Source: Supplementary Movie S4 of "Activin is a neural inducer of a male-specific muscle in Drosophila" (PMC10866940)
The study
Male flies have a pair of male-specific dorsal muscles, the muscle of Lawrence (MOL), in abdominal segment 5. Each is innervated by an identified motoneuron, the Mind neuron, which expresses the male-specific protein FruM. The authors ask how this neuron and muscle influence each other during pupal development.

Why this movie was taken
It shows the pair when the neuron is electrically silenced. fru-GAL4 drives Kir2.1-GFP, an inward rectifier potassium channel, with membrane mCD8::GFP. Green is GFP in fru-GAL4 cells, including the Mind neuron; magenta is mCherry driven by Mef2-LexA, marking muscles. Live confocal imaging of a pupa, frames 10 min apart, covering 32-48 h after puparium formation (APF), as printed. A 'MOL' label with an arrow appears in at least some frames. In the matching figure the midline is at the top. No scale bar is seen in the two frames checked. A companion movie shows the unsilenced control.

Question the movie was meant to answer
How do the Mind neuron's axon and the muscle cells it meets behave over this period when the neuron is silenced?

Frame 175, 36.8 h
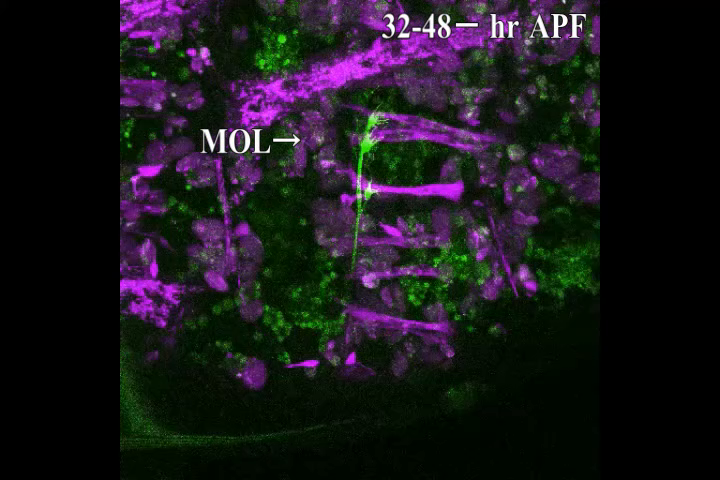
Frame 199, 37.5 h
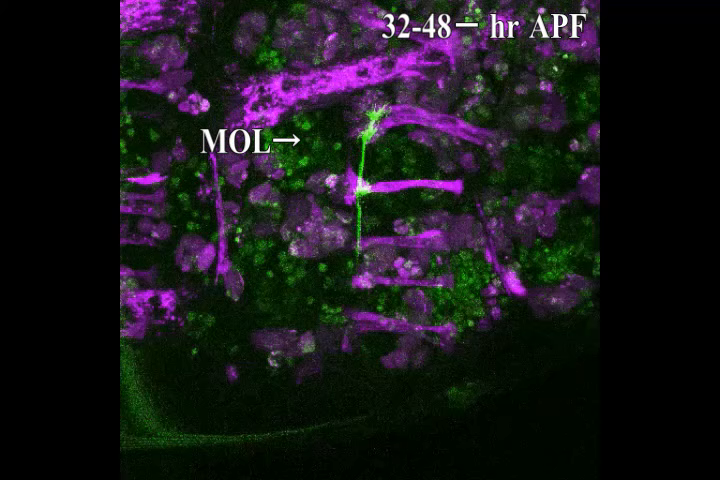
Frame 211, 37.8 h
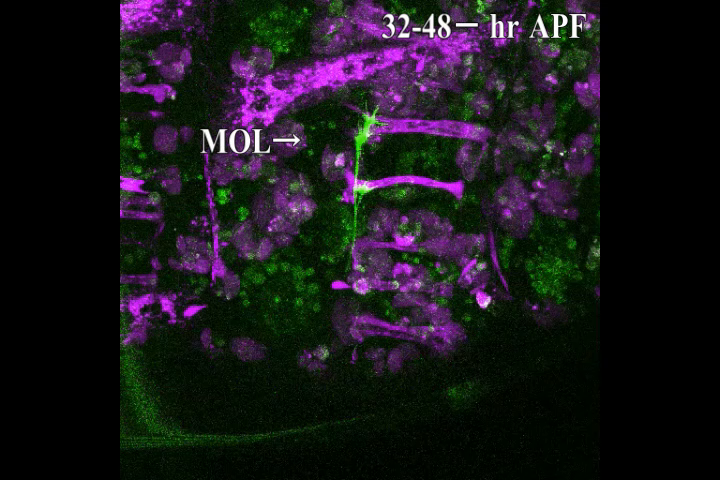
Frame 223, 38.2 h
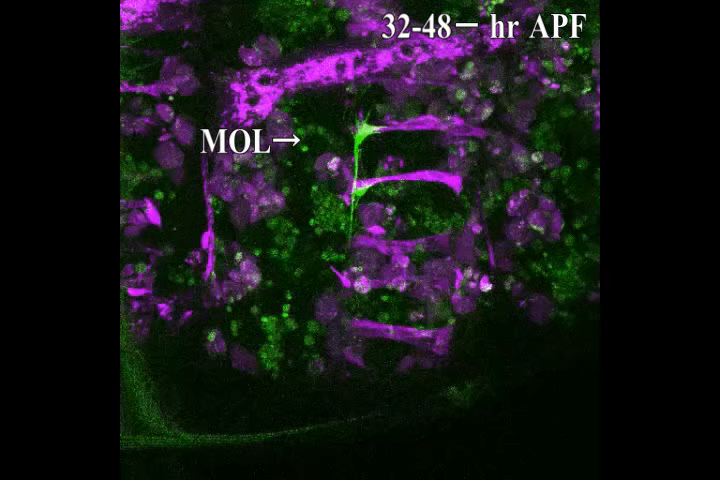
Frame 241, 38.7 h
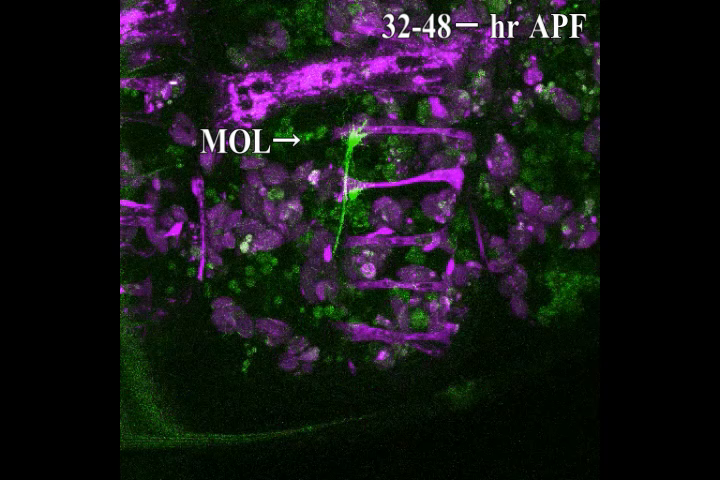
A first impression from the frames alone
The MOL loses bulk while the axon terminal is still on it. The muscle changes from two packed strands at 37.5 h to one narrow bundle by 38.5-38.7 h, while a bright terminal still caps its near end. The main terminal slips back only afterwards. This order does not fit a simple sequence of axon leaving and muscle then starving. Inference: either an attached but silenced terminal already fails to supply trophic or activity-dependent support, or a failing muscle later releases the axon. One of the two strands may have been lost selectively.

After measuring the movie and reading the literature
Silenced nerve's muscle loses one strand first
In one silenced pupa, one of the two strands of the motor neuron's target muscle breaks while a shrinking nerve ending is still attached, and the second breaks after most of the ending has left, a sequence the authors already show and describe.

Replicate silenced pupae, z-stacks, acute silencing and muscle ablation are all unavailable here, so the cause of this event is untested and everything below rests on one muscle in one silenced pupa.

In that muscle the reader's observation is right. Two strands converge between 34.7 and 37 h of movie time. The muscle is about 16 px wide up to 38.0 h, 15 px at 38.17 h and 7 px ten minutes later. This is the largest single-step fall of the 33 tested, and the largest sustained one, for width and for total signal. What remains is as bright as before. The upper strand humps, comes loose near the axon and leaves round fragments above the survivor; the narrowing travels from near to far, though those widths are noisy. Loss of one myotube is the best reading, about 90%.

The order needs narrowing. A bright terminal is attached throughout, but it is not unchanged: it shrinks slowly from 36.2 h and loses a quarter of its area between 38.00 and 38.17 h, when the strand is detaching. The shaft and lower contact do not dim then, so this is not a focus change. The main withdrawal comes at 39.7-40.0 h. The second strand stays mostly 6-10 px wide and breaks at 41.7-42.0 h, after most of the terminal has left. So the first strand argues against simple starvation after axon loss, and the second does not.

One measurement weakens any claim of specificity. The neighbouring conventional muscle also loses up to half its measured signal, slightly later. It is saturated and survives, but general effects of Kir2.1 cannot be dismissed, and the paper warns of them. All three unsilenced movies keep their MOL.

The paper already has this. Its text gives the first fragmentation at 39 h 40 min and the second at 43 h 20 min with axon retraction. Fig. 4K-M appears to print these same three images with the terminal in place, schematic H'' draws it, Fig. 3 shows the MOL missing in silenced flies, and the Discussion offers both causal readings. Figure times run 80 min later than the movie clock. The nearest independent paper I opened proposes that a dismantling larval muscle signals its motor neuron to retract (PMC3390346); that fits one rival without testing it here.

Left as new: a measured time course only. Seen is a strand-by-strand loss with a shrinking attached terminal; inferred, at about 45%, is that the silent, poorly spread terminal fails to maintain the muscle.

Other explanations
1) Strand moved out of depth or behind the other. Against: fragments, signal lost in one step and not regained. About 7%.
2) Bleaching, focus or display. Against: steady MOL peak; green shaft and lower contact unchanged at the step. Partly for: neighbouring muscle also dims, but later. About 3%.
Causes (may overlap):
3) Failing muscle releases the axon. For: main withdrawal (39.7-40.0 h) is 1.4-1.7 h after the first strand breaks; in larval muscles a dismantling muscle is proposed to signal axon retraction (PMC3390346). Against: terminal area fell before and at the first break; second strand breaks after most of the terminal left. About 25% as the main driver.
4) Axon withdrawal starves the muscle. For: second strand; slow earlier terminal decline; fine processes lost at 36 h in the legend. Against: bright terminal still attached at first break. About 25% as the main driver.
5) Parallel effects of silencing with no causal order. Not excluded.
6) General ill-health from Kir2.1. For: the neighbouring muscle also thins; the paper warns of undergrowth and lethality. Not excluded.

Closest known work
PMC10866940 (source, opened): same pupa, same events, same order, both causal readings. Left as new: only the measurements.
PMC3390346 (opened at matched passages): nearest independent paper. At metamorphosis larval neuromuscular junctions dismantle; the authors propose that the dismantling muscle sends a TGF-beta family signal that makes the motor neuron retract. Same: muscle-side breakdown instructing axon retraction. Different: normal larval muscle at 0-8 h APF, no silencing, no two-strand muscle; its statement that muscle dismantling is instructive is marked 'result not shown'.
PMC4855724 and PMC4177838 (search openings only, checks, not opened): larval muscle histolysis imaging; activin at the larval junction. Leads only.

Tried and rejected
Bleaching/focus: rejected for the MOL step.
Splicing: each image is repeated six times; no splice found around 37-39 h.
One tube with a row of nuclei instead of two strands: plausible from dark holes at 37.7-38.0 h, disfavoured by earlier separate strands, recoil and fragments.
My earlier claim that the neighbouring muscle thins only gradually: withdrawn, it has steps of about 30% after 38.3 h.
Control arbor area: clipped by the window and unstable, not used.
MOL tracing after 41.5 h fails; not used.

